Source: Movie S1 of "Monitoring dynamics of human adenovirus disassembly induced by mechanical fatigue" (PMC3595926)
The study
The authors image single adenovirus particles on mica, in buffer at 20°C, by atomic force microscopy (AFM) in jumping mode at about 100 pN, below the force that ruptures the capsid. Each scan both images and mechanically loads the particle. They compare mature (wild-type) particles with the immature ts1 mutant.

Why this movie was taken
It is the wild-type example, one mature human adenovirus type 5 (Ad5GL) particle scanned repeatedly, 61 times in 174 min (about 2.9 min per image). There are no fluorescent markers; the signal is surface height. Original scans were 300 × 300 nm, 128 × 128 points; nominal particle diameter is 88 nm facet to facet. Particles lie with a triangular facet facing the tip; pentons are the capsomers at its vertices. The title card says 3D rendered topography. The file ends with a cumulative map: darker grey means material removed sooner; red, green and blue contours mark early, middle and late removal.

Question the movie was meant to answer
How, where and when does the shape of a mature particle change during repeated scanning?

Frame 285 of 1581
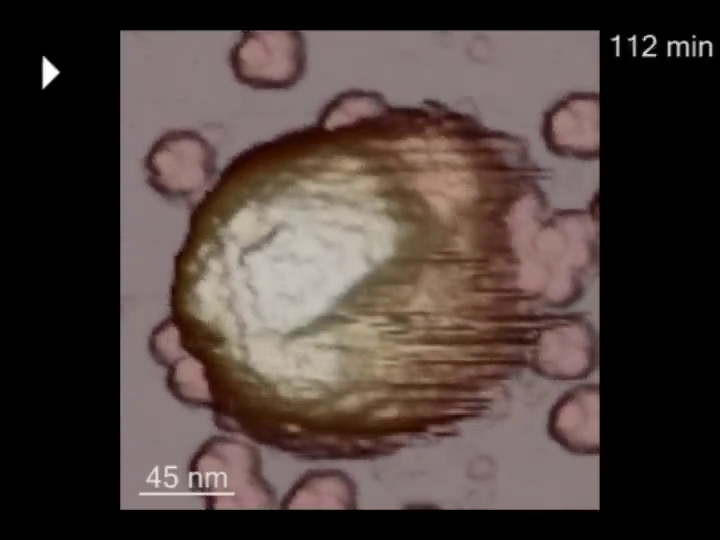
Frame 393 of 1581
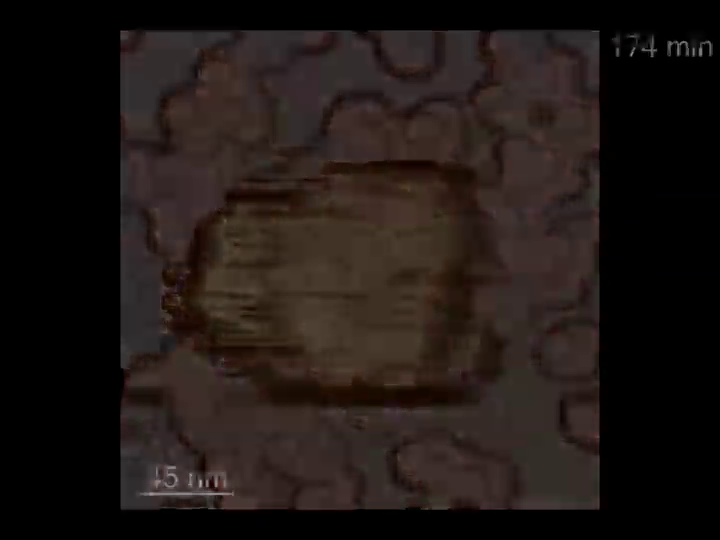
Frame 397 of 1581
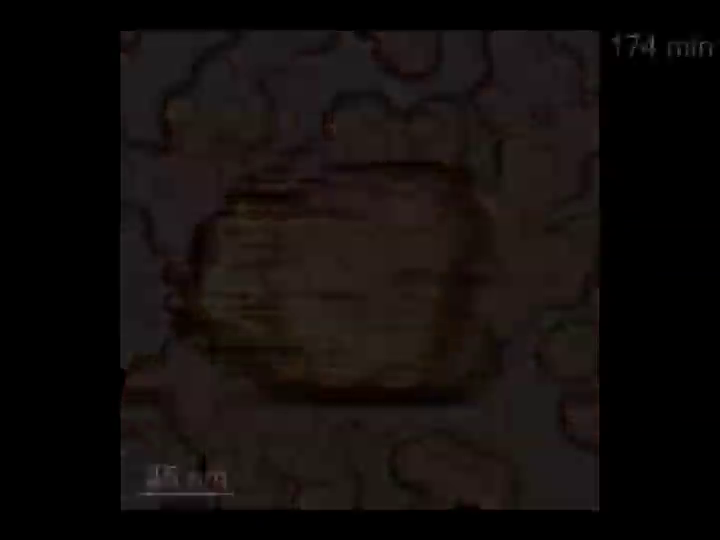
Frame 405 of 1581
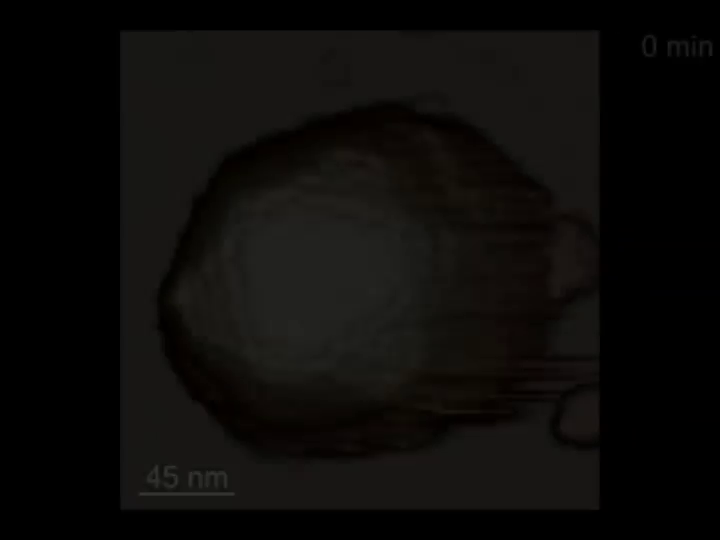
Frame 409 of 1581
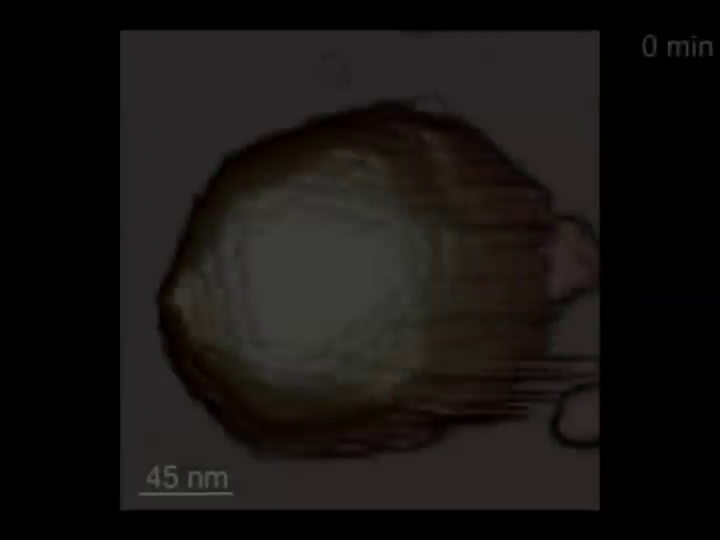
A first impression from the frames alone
More material lands during the early and quiet stages than three pentons would explain. Seen: the 0 min scan has only a couple of lumps. By 11 min, with one penton marked, new lumps lie at other sides of the particle. More arrive at 42 min and by 67-79 min, before the large flank drop, so new deposits appear to exceed the three marked pentons. The upper facet otherwise stands high. Inference: the particle may be losing pentons or hexons from hidden lower vertices and flanks during the apparent pause, making the metastable shell less intact than its top suggests. Adsorption of free protein from buffer, or from other particles outside the field, could produce the same.

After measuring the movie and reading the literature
Slightly more debris lands than three lost pieces
Around one repeatedly scanned adenovirus particle, five or six new capsomer-sized lumps landed before its large flank drop, against three marked penton losses; one unlabelled side vertex also changed abruptly, but where the extra lumps came from was not tested.

Two tests that would settle this could not be run: timed images of distant mica, and lump volume against particle volume loss. What follows is a count in one particle, plus inference about its source.

An adenovirus shell has 12 pentons, and three face the tip here. The first reader saw more debris than those three could supply. Six new tall lumps appear before the large flank drop at 79-81 min, five of them clear, lasting steps at fixed places while bare-mica patches stay flat. The marked pentons leave at 11, 17 and 22 min. The excess is real but small and late. By 22 min only one clear lump, or two with the shallow one, had landed; the total passes three only at 53-56 min. No lump lands between about 11 and 34 min. The 'early' half of the claim therefore fails.

Two sources on the particle are plausible. First, the bright left lateral vertex changes abruptly at 20-25 min and does not recover. It is the strongest local darkening between 6 and 70 min and is unlabelled. I infer a fourth penton loss, with doubt: the top outline shrinks by as much in the same interval, some upper-left sectors change for a few scans, and no lump lands then. Second, the last three lumps come at 53-67 min, while the right vacancy opens into the fracture that the paper reports. My patch measure of that opening is weak.

Adsorption of free protein remains a serious rival. Two features were there at 0 min. Debris in Fig. 3b is denser near the scanned particle than far away, and my rough eye count predicts about one background lump in this view, but that is another particle, seen once, and the two initial features already exceed it.

The other movies add little. Among four opened, one ts1 movie (s5) shows about five early lumps, with a growing void as a confound; the other ts1 movie (s4) shows no excess; the two mature ones cannot test it.

The paper knows the ingredients: penton loss, hexon debris after collapse, occasional views of lateral pentons. In the main text and Figs 2-5 it does not time debris before collapse or mention this vertex; the supplementary text was unavailable. What remains is a modest caution for this one particle: an upper facet that looks intact may hide some loss at its side. Loss from hidden lower vertices is not shown.

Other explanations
Free protein adsorbing from buffer or stock (about 0.3 as main source). For: features at 0 min, an arrival by 3 min, arrivals not tied to vertex losses. Against: lower far-field density in Fig. 3b, a single end-point image of a different particle. Not excluded.

Lumps moved in from the cropped margin of the 300 nm scan, or from neighbours (about 0.1). Landed lumps stay put for tens of minutes and the paper reports neighbours intact, but the margin is unseen.

Display or tip artefact (about 0.05 for the five clear lumps): they persist while bare patches stay flat. Possible for the shallow sixth.

Left-vertex change from tip, tilt or scale change instead of penton loss (about 0.4): favoured by the simultaneous 2-2.6 nm top recession and transient change at the upper left; disfavoured by the steady sectors at 160-170 and 210-240 degrees and the localised maximum.

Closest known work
PMC3595926 (text opened): nearest, and the same movie. It already has vertex loss, the fracture from the right vacancy, hexon debris after collapse and occasional lateral pentons. Left over: the timing of debris before the flank drop against penton loss, and the unlabelled left-vertex change in this one particle.

PMC10081844 (passages opened): same assay on Ad5 wild type and protein V mutants; visible-facet pentons, volume loss, capsomer blobs after collapse. No pre-collapse debris timing in the passages read.

PMC13031453 (passages opened): review stating that repeated imaging can drop single capsomers.

PMC5192398 (abstract only): uncoating review.

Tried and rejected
Connected-component segmentation missed lumps touching the particle or frame edge. Left-outline protrusion fits were spoiled by scan lines and showed no clear step; registered brightness did. Disruption-map grey area rose slowly in the quiet stage, but blur, contour lines and the overlay affect it, so it was not used. Pink maps of s4-s6 mixed lumps with flank colour, so those counts are by eye and not blinded. Far-field density in Fig. 3b was an eye count. Lump width cannot separate penton from hexon.

